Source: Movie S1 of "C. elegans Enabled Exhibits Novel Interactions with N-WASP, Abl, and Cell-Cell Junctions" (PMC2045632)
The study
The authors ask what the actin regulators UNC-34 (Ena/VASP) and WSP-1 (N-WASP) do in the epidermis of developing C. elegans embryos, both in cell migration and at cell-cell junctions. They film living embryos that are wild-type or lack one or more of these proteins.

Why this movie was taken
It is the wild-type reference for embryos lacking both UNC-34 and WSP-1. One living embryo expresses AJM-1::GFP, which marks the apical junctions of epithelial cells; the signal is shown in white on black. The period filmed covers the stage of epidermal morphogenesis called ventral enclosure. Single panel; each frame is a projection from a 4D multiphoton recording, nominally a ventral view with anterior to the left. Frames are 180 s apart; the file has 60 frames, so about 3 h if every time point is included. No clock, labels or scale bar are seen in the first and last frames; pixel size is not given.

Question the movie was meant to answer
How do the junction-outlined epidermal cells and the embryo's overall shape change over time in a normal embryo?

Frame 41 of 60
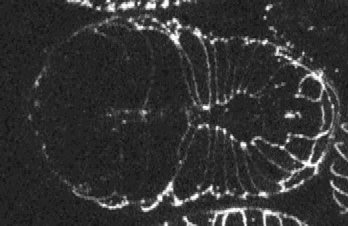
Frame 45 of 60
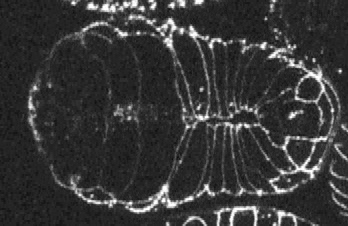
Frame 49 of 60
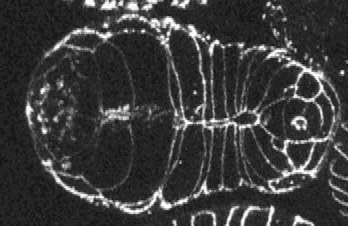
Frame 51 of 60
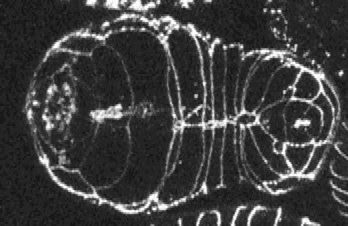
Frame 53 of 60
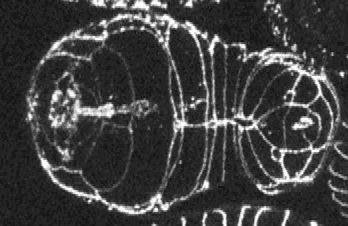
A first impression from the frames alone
The first leading-cell midline contact seems not to mature into a lasting left-right junction. Frames: the anterior tips of the two sides converge at the midline (38-39), and faint foci bridge them (39-43). Farther back, the opposed edges then mature into a bright midline AJM-1::GFP belt. The band just in front of the leading-cell vertex instead stays without a clear midline belt through frame 60, although its transverse borders are traceable from flank to flank. In front of it, a short lengthwise midline link between the two head borders becomes visible from about frames 51-53. Inference: the gap in the seam may mark early fusion of an opposed pair of cells, a contact that never recruits much AJM-1, or one cell spanning the midline. Known: many C. elegans epidermal cells fuse into syncytia, and fusion removes apical junctions. The notes describe the bridge as a nascent junction but do not follow its fate.

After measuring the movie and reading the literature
One leading-cell pair may merge without a seam
As the worm embryo's skin closes along its belly, one pair of front cells shows no lasting seam where the two sides meet, and in one other embryo the matching pair seems to share its contents soon after touching, which suggests that the two cells merge early.

Three tests that the fusion reading needs are missing: a membrane marker, an eff-1 mutant, and the S4 mutant as a no-contact control. The reading rests on one embryo per marker.

During ventral enclosure, epidermal sheets from left and right meet along the belly, two pairs of leading cells first. Each pair would be expected to build an apical junction at the midline. The first reader noticed that one band near the head-trunk boundary never shows such a seam.

The pixels agree, in 1 of 1 embryo measured. In Movie S1 the edges converge at frames 38-39. Behind the vertex a belt is strong from frame 43. In the band in front, a ridge search at frames 51-55 gives 5-14, against 6-14 in flank controls, 12-55 for a faint link further forward and 93-125 for the belt. Higher scores in frames 49-50 (16-33) lie where pharyngeal signal overlaps, so a brief early seam is not excluded. Frames 56-60 were judged by eye. Fig 1A' shows the same layout in wild type.

In S3 and Fig 1C', a narrow dark cell lies just behind the second leading pair. A matching narrow cell meets at the S1 vertex, so the seamless band is probably the second pair. This is inferred.

S3 fills the cytoplasm and its two sides start unequal. In this one embryo the second pair's left-to-right nuclear ratio is about 1.6 until frame 25, falls to 1.1 by frame 43 and stays there, beginning two to four frames after contact. The front pair's nuclei do not equalise. That favours mixing in the second pair. Three results count against a simple version. The right nucleus brightens mainly in frames 24-28, but the left dims mainly in 37-43. The front-left to second-left ratio shifts by as much. One of two cytoplasm patches in the front pair drifts towards equality. Focus or nuclear movement could contribute, so I put early fusion at 65%. An unfused contact poor in AJM-1 is the main rival. One cell spanning the midline from the outset is very unlikely, because two edges converge.

The belt segment just behind the vertex is continuous to frame 55, broken at 56 and not seen from 57. This fits later fusion of a mature junction, though the embryo is rolling.

Fusion of ventral pairs around enclosure, with EFF-1 at their border, is known. The source figures show the band but the passages read do not discuss it. What may be new is only the order: one pair merging without a lasting belt. Older fusion maps that may already give it could not be read.

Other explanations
1. Unfused contact that recruits little AJM-1: about 22%. For: no membrane label; equalisation in S3 is in two steps and not reciprocal in time. Against: ratio settles at ~1.1 for over 30 frames while the front pair diverges.
2. Seam hidden by pharynx, depth or contrast: about 9%. For: scores of 33.4 and 16.5-17.9 in frames 49-50, and masking in 40-50. Against: from 52 the pharynx (y~105-112) is clear of the midline (y~125-131), and the faint link is detected.
3. One cell spanning the midline from the start: about 2%. Against: two separate edges converge in S1 frames 36-39, and S3 has one cell and nucleus per side.
4. Display artefact: about 2%. Saturated pixels at most 1.1% by frame 55 and 2.2% at frame 60 in the frames sampled, and no identical consecutive frames from 36 on.

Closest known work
Nearest opened: PMC4723337 (passages). EFF-1::GFP accumulates at the border of a ventral pair of fusion-fated cells during enclosure and elongation; YFP spread between cells reports hyp6/hyp7 fusion. Same: a ventral pair fusing around enclosure, dye-mixing logic. Differs: the passages read do not name the pair or compare fusion with belt formation.
PMC7151205 (passages): right after enclosure the apposed ventral membranes of newly formed junctions fuse. Same process; no pair-by-pair order in the passages read.
PMC5612239 (passages): loss of the DLG-1 border marks fusion; dorsal cells.
PMC13072950 (passages): leading cells establish new midline junctions.
PMC2274882 (passages): AJM-1::GFP enclosure in wild type and plc-1; no leading-pair fusion described.
PMC12772960 (passage): 23 embryonic fusions make the first hyp7, dependent on EFF-1.
Left as new: only the suggestion that one pair fuses before it builds a lasting belt. Podbilewicz and White 1994 and Mohler 1998 may already list it and could not be read.

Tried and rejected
Row-maximum profiles picked up the pharynx, not the link, and were replaced by a ridge search in the midline rows; its link values before about frame 50 are also contaminated by pharynx. Perinuclear cytoplasm patches covered only the front pair: the dorsal patch stayed unequal (1.7-2.6), but the ventral patch fell from 1.91 (frame 40) to 1.18 (frame 78), which taken alone would speak for front-pair mixing; vacuole-like holes and thin cytoplasm make it unreliable, but it goes against the claim that the front pair stays separate. My first reading, that the band was the front pair and unfused, was dropped after Fig 1C'. S3 flipped and rotated resembles Fig 1C', so they are not counted as independent.

